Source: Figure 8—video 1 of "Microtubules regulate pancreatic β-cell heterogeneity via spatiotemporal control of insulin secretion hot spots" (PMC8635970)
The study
The authors attach intact mouse islets (Ins-Apl mice, mApple in β-cell nuclei) to dishes coated with human placental vascular extracellular matrix, alter microtubules with drugs, and record single insulin secretion events by TIRF microscopy at the attached side.

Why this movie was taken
It belongs to tests in which calcium influx is forced by KCl, which depolarises the membrane, here without a glucose stimulus. Left panel ("KCl DMSO"): control islet. Right panel ("KCl Noc"): islet pretreated with nocodazole, which depolymerises microtubules. Greyscale is FluoZin-3, a dye that does not enter cells and fluoresces on binding zinc released with insulin; a brief flash represents one secretion event. Dye and KCl were added together (10 mM KCl in the caption, 25 mM in the text). Each frame is a projection of five camera frames, 500 ms in all; the clock, apparently min:s, runs 00:00 to 02:29 after stimulation. Scale bar 10 µm. Whether the displayed frames are background-subtracted is not stated.

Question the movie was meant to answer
Where and when do secretion events occur after KCl, and does this differ between islets with and without microtubules?

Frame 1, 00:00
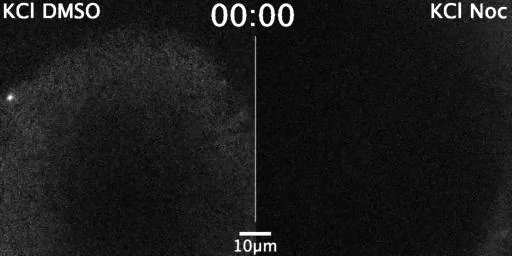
The β-cells in these two islets rest on vascular matrix, which stands in for the capillary-facing surface where, in other work, insulin release is concentrated. Each cell stores insulin crystallised with zinc in dense-core granules. Normally, glucose metabolism raises ATP, closes KATP channels and depolarises the membrane; calcium then enters through voltage-gated channels and triggers SNARE-mediated granule fusion. KCl depolarises the cells directly, skipping the metabolic steps, so the test bears on which granules can respond once calcium rises. Microtubules in β-cells form a dense, largely non-radial network that is known both to carry granules and to withdraw them from the membrane. Removing it could therefore free more granules to fuse, change where they fuse, or eventually limit supply.

At time zero, neither islet shows widespread secretion. The control has one compact FluoZin-3 spot near the islet's edge, possibly a first fusion event, though a single frame cannot separate a flash from a lasting zinc-rich deposit. Its diffuse peripheral signal is probably dye or zinc beneath the islet rather than individual exocytosis. The nocodazole-treated islet shows no discrete event, and the close-up is empty. β-cell borders are not visible here, so events cannot yet be assigned to cells.

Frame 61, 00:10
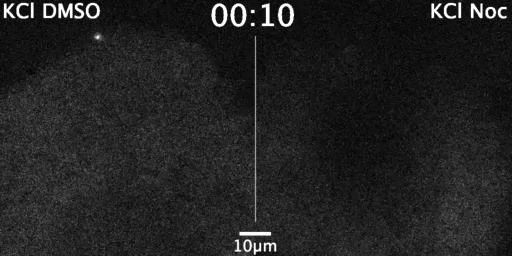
Β-cells in both islets have begun fusing granules one at a time, mostly at the islet's rim. In the control, the first spot is gone by 00:02, so it was a transient release event rather than a lasting deposit. At 00:03 two brighter flashes, half a second apart, appear only 2-3 µm from it, and others follow elsewhere along the margin, about a dozen by 00:10. The brighter flashes could be larger zinc loads or several granules fusing together. The close group hints at a preferred release site, but separate events could coincide by chance.

The nocodazole-treated islet stays silent for about four seconds, then releases at two rim sites at 00:04, very brightly at its upper edge at 00:05, and again at 00:08 and 00:09. Its β-cells therefore need no intact microtubules to fuse granules once KCl has depolarised them.

The dark zones beneath both islets are filling in, probably as FluoZin-3 diffuses inward, far more slowly under the treated islet. KCl presumably follows the same route, so outer cells may both depolarise first and be detected first. The peripheral pattern and the treated islet's later, sparser start may therefore partly reflect access.

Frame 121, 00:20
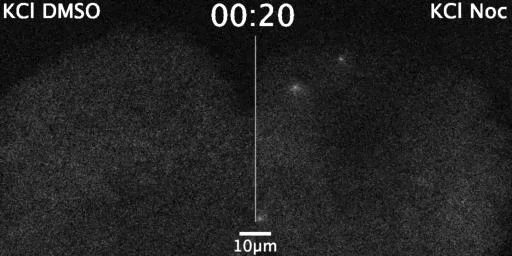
The nocodazole-treated islet now releases at least as often as the control, about a dozen events against nine, so its β-cells respond strongly to KCl without an intact microtubule network. One small region of its upper margin fires four times between 00:12 and 00:17, all within about 3 µm, and at 00:14 the zinc flash there is very large. Two earlier flashes, at 00:04 and 00:09, came from the same place. A second upper site repeats at 00:15, 00:18 and 00:20. The signal returns to background between bright flashes, so this is repeated fusion rather than lingering zinc, probably in the same cell or close neighbours.

At 00:13 another very bright flash appears about 30 µm inside the rim and is gone by 00:14. Dye and KCl therefore already reach some deeper cells, though the darker zone may still lag. Three separate sites flash together at 00:20.

The control also releases repeatedly, mostly at the rim, with two bright flashes from almost one spot at 00:16 and 00:17. At 00:12 it gives a large flash roughly 9 µm inside, so release deeper than the outermost edge is not peculiar to nocodazole. One islet per condition over ten seconds cannot rank them.

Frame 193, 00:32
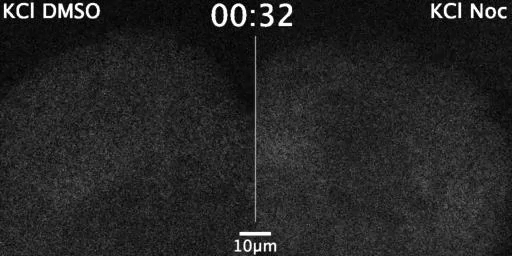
In both islets, β-cells are still fusing granules in brief, scattered events, about ten in the control and seven in the treated islet. At 00:22 the control releases at two rim sites roughly 70 µm apart, too far for one β-cell. A weaker control site a few micrometres inside the margin repeats at 00:28, 00:29 and 00:31 within less than 1 µm, so repeated release at one place also occurs with microtubules intact.

The nocodazole-treated islet gives its largest flash of this interval at 00:23, from the upper-margin site that fired repeatedly before 00:20. Another rim flash follows at 00:28. At 00:31 a bright compact flash appears about 26 µm inside the rim, so deeper cells are releasing as dye reaches them, and treated-islet events are both peripheral and interior.

Most flashes are confined to a single half-second image as zinc disperses. The scattered timing fits a small pool of primed granules, probably refilled slowly without glucose's metabolic amplification, though calcium was not measured.

A dark patch at 00:24, exactly where the 00:23 flash had been, suggests that a recent image is subtracted, which could hide lingering zinc.

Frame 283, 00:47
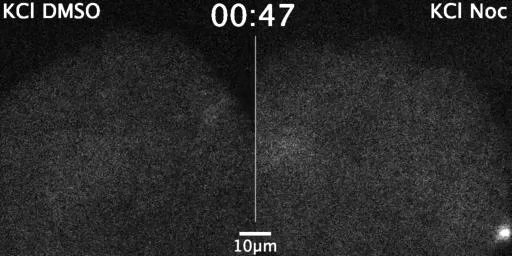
Β-cells release repeatedly from nearly the same place in both islets. In the nocodazole-treated islet, a faint zinc signal at 00:34 is followed at 00:39 by a bright flash within about 1 µm of it, with little signal there at 00:37, and a larger flash follows at 00:41 some 5 µm away. This favours new fusion over lingering zinc. A separate bright flash at 00:34 lies about 10 µm away, roughly one β-cell diameter, so neighbouring cells may also be involved. Faint haze nearby at 00:42 shows that zinc sometimes clears more slowly, unless this is another weak event.

The control does the same: flashes at 00:35 and 00:39, slightly inside its margin, lie about 1 µm apart. From 00:43 to 00:46 one stretch of its opposite margin releases at five sites within about 10 µm, including a very bright flash at 00:45. The diffuse patch there at 00:47 lies over a flash seen at 00:46, so it is probably that zinc spreading.

The treated islet also releases about 34 µm inside its rim at 00:40, and brightly at the rim at 00:47. Both islets thus still secrete at similar rates, about eleven events against eight, mostly peripherally.

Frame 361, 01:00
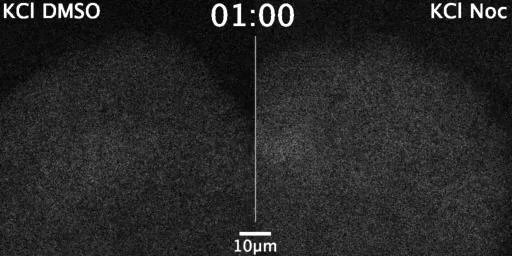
Granule fusion has stopped in the nocodazole-treated islet but not in the control. The treated β-cells release at the rim at 00:48, about 22 µm inside at 00:49, and weakly near the upper edge at 00:49; then no flash appears through 01:00. Over the same time the control releases at its rim at 00:49, 00:50 and 00:52, brightly at two margin sites together at 00:53 with a weaker third, and again at 00:56 and 00:59.

The treated islet had been giving about seven events every ten seconds, so eleven silent seconds are hard to put down to chance. Because the lull is not shared, it may reflect microtubule loss, for instance if granules near the membrane are used up and not replaced, or simply a difference between two islets. Sustained depolarisation can also inactivate calcium channels, which in an insulin-secreting cell line explains falling exocytosis better than pool depletion (PMC4126658). That alone would not separate the islets unless their calcium entry differs, and calcium was not measured.

The control's diffuse patch at 00:47 has gone by 00:49, which fits dispersing zinc. The faint glow inside the treated islet persists without flashing, so release rather than dye access now seems to be the limit.

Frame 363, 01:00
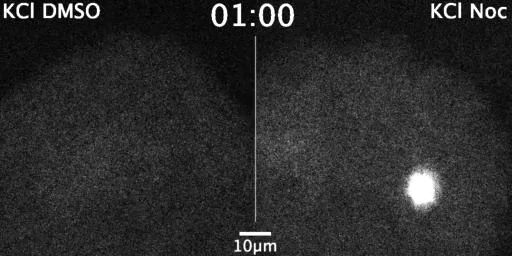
A β-cell in the nocodazole-treated islet has abruptly released a very large zinc load, ending that islet's eleven-second lull within half a second, with no flash in the control at the same moment. The FluoZin-3 flash lies roughly 30 µm inside the visible rim, where there was no signal just before. This part of the islet had released before: smaller flashes at 00:31, 00:40 and 00:49 lie 5-9 µm from its centre, about one β-cell width. The burst therefore comes from an area already shown to secrete and to be reached by dye.

The saturated core spans about 9 by 11 µm, near the width of a β-cell and far larger than a granule. Zinc can diffuse several micrometres within one 500 ms projection, so the spread does not outline the fusion site. Several granules fusing together, or with one another, is plausible; so is sudden leakage from a damaged cell. Rapid clearing or repeated flashes here would favour exocytosis. One burst cannot yet be credited to microtubule loss.

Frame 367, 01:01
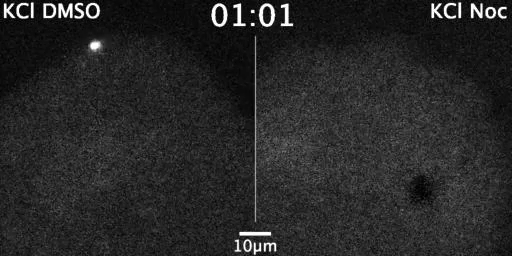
The zinc burst in the nocodazole-treated islet was brief: its signal collapsed within about half a second, which favours sudden granule discharge, perhaps several fusing together, over sustained leakage from a damaged cell. Brief membrane rupture remains possible. In its place is a patch darker than its surroundings, which almost certainly means that an earlier, brighter image is being subtracted. The patch therefore shows that zinc fell, probably by diffusing away, but not that it cleared fully.

In the control, a β-cell at the islet's rim has released a smaller, compact zinc load about 3-4 µm across, two seconds after that islet's previous flash at 00:59. Primed granules there are still being used under KCl while the treated islet, apart from its one burst, has gone quiet.

If subtraction applies throughout, steady zinc or dye would be suppressed, so my earlier account of dye filling the islets' interiors is less secure.

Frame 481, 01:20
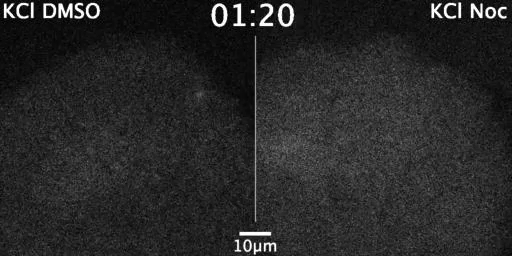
Granule fusion continues steadily in the control and only occasionally in the nocodazole-treated islet. Control β-cells release at the margin at 01:02, 01:03, 01:06 and 01:11, and give two flashes at 01:13, one of them a compact zinc load about 12 µm inside the visible margin, so interior release also occurs with microtubules present. Another marks the rim at 01:19. At 01:20 a dimmer, more diffuse FluoZin-3 signal appears about 10 µm from the interior flash, nearer the rim and almost exactly where a faint diffuse one appeared at 01:10. Repeated weak release at one place is likely, though the dim signal may be zinc spreading from deeper fusion.

The treated islet resumes with a bright rim flash at 01:08, within about 2 µm of ones at 00:08 and 00:47, and a stronger one at another rim site at 01:17, with weak signals at 01:16 and 01:19. These cells can thus still fuse granules, and a release site can stay usable for a minute without microtubules. The burst site is quiet again, with no sign of continuing leakage, and its dark patch cleared within half a second, suggesting that a recent, moving reference image is subtracted. About four events against eight is a difference, but from one islet each.

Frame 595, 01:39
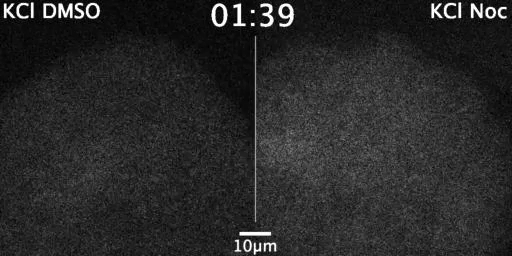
The control islet is still releasing, while the nocodazole-treated islet gives a single clear event. After the control's dim signal at 01:20 disperses, a β-cell about 8 µm inside its margin releases brightly at 01:25. Further flashes follow at 01:27 at two sites, at 01:28, and at 01:34 well inside the islet. At 01:37 a large irregular burst spreads over about 10 by 12 µm, nearly 30 µm inside, within one half-second image. Large, sudden zinc bursts are therefore not peculiar to nocodazole; several granules fusing together or brief membrane rupture could explain this one as well.

The treated islet's one bright flash, also at 01:37, is at its upper rim, near the site used repeatedly before 00:45. Its 01:00 burst site remains silent.

In other work, KCl without glucose gives a first-phase-like response when strong and only a small transient one when weak (PMC8229681). The treated islet's decline resembles that; the control's is slower. Losing microtubules has not visibly sustained secretion, although slow priming and reduced calcium entry cannot be separated.

The treated islet's broad interior glow persists without flashing, so it is not itself fusion. A recent reference should remove a steady glow, so my moving-subtraction idea needs qualifying: the residue may be noise from dye- or zinc-rich areas.

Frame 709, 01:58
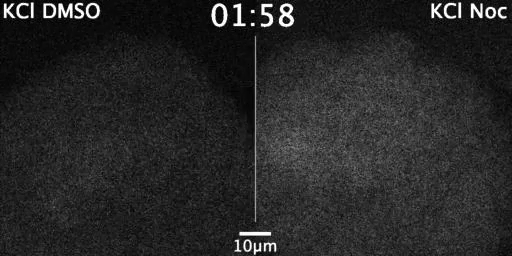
Release has now become rare in the control as well. It gives a weak flash about 9 µm inside its margin at 01:39-01:40, and at 01:45 a β-cell at its rim releases a compact zinc load about 3 µm across that is gone by 01:48. Late fusion with microtubules intact fits slow, occasional priming, probably while some calcium entry persists, though neither was measured.

The nocodazole-treated islet shows one faint zinc signal at its margin at 01:46, only a second after the control's, at a place that also released at 00:28 and 00:48. These cells are therefore not wholly spent. Its broad interior glow brightens and dims between views without a lasting trend or compact centre, so it gives no evidence of fusion or steady zinc build-up.

Any granules freed by microtubule loss are not visibly sustaining release here under KCl alone. With only about two control events and one treated event over this time, the islets can no longer be ranked.

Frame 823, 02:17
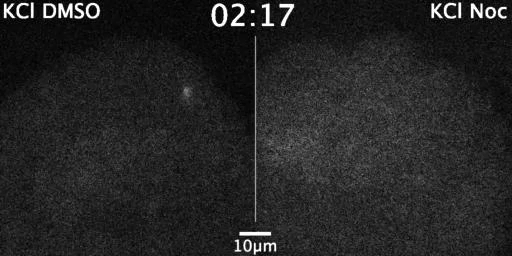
Control β-cells still release occasionally, so calcium-triggered fusion is possible more than two minutes after KCl. Faint signals appear at 01:59, 02:00 and 02:03 about 20 µm inside the margin, a bright compact flash marks the rim at 02:06, and another appears at 02:17. The last has a core about 3 µm across, lies roughly 9 µm inside the visible margin, and was absent in the image before. Its faint tail on one side is probably zinc spreading through the narrow space beneath the cell.

I have leaned on slow priming to explain such late events. An already primed granule, far from open calcium channels and simply slow to fuse, would look the same; in an insulin-secreting cell line most exocytosis appears to occur away from the channels (PMC4126658).

The nocodazole-treated islet gives only a weak signal at 02:16, from the same margin site as at 01:46, and its interior glow merely flickers. Microtubule loss therefore brings no visible late rise in secretion under KCl alone. The few late events suggest somewhat more persistent release in the control, but this is one islet of each kind.

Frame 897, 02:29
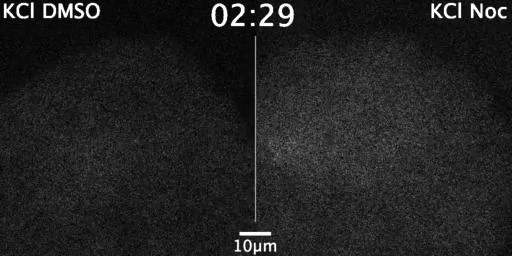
Both islets end the recording with sparse release rather than silence. The control β-cell's zinc signal from 02:17 is gone by 02:18, a brief release like the earlier ones. At 02:23 the nocodazole-treated islet gives a clear flash at its margin, within 1-2 µm of weaker ones at 01:46 and 02:16, so its cells keep some granules able to fuse and reuse the same place without microtubules. The control follows with a diffuse flash near its rim at 02:26 and a small one far inside at 02:28.

Over the movie, KCl evoked scattered single events, mostly near the islet margins. The two islets released about equally often in the first 50 seconds; release then fell gradually in the control and abruptly in the treated islet. That course fits use of a limited primed pool with slow refilling, probably with declining calcium entry. Microtubule loss thus did not visibly enhance release here, and may have let it fade sooner. In other work, it boosts glucose-stimulated secretion (PMC9305484), so its effect may require glucose's amplifying signals, but this movie lacks that comparison and shows one islet per condition.

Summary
Β-cells store insulin with zinc in dense-core granules. KCl depolarises them directly, calcium presumably enters through voltage-gated channels, and primed granules fuse; FluoZin-3 reports the escaping zinc. The control islet releases from 00:00, mostly at its rim. Nocodazole-treated β-cells follow from 00:04 and by 00:20 release at least as often, so fusion does not need intact microtubules. Both islets then release frequently until about 00:50, each flash usually lasting only one half-second image.

The treated islet then falls silent for about eleven seconds while the control continues. One very large zinc burst ends that lull at 01:00 and collapses within half a second. Afterwards the treated islet gives only occasional flashes (01:08, 01:17, 01:37, 02:23, with a few weaker ones), while the control continues regularly to about 01:37, including a large interior burst, and then slows. Use of a limited primed pool, with slow refilling and probably falling calcium entry, would explain this course, but neither was measured.

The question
Largely answered for these two islets. I count roughly 75 events in the control and 45 in the treated islet: 44 and 36 in the first 50 seconds, then 31 and 9. Nocodazole therefore does not increase release under KCl; treated release starts a few seconds later, matches the control, then declines earlier. About 85% of control and 75% of treated events lie within 12 µm of the visible margin, which is only about a quarter of the islet area, and both conditions also have interior events. The late difference rests on one islet per condition, weakens when only the brightest flashes are counted, and could reflect uneven dye and KCl access early on. This movie has no glucose condition. In a companion movie of other islets given KCl plus glucose, the treated islet gives more events than its control (about 130 against 70), as expected if the microtubule effect needs glucose, but again from single islets.

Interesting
1. The treated islet's 01:00 burst, about 9 by 11 µm at its core, could be compound fusion of several granules or a brief membrane rupture. Its rapid collapse moderately favours fusion, and the control shows a fainter large burst at 01:37, so microtubule loss is not required. Faster imaging with a granule-membrane marker and a cell-integrity dye would separate these.

2. Release recurs at the same places in both islets, more than expected if event positions are shuffled by a few micrometres. One treated site fires seven times within about 3 µm from 00:04 to 00:23, and another recurs from 00:04 to 02:23. Release sites therefore seem to persist without microtubules, perhaps held by adhesion-linked scaffolds such as ELKS and liprins, which in other work mark secretion hot spots (PMC10250740). In other work, high potassium also drives fusion at the matrix-facing membrane (PMC12393827). Labelling these scaffolds or calcium channels would test it.

3. Early release is mainly peripheral while both interiors start dark and then fill, much later in the treated islet. Rim cells may be more responsive, or KCl and dye may simply arrive there first. I favour access for the early delay, with low confidence, because rim release still dominates after the interiors have filled. Preloading dye, uncaging calcium and imaging calcium would test it.

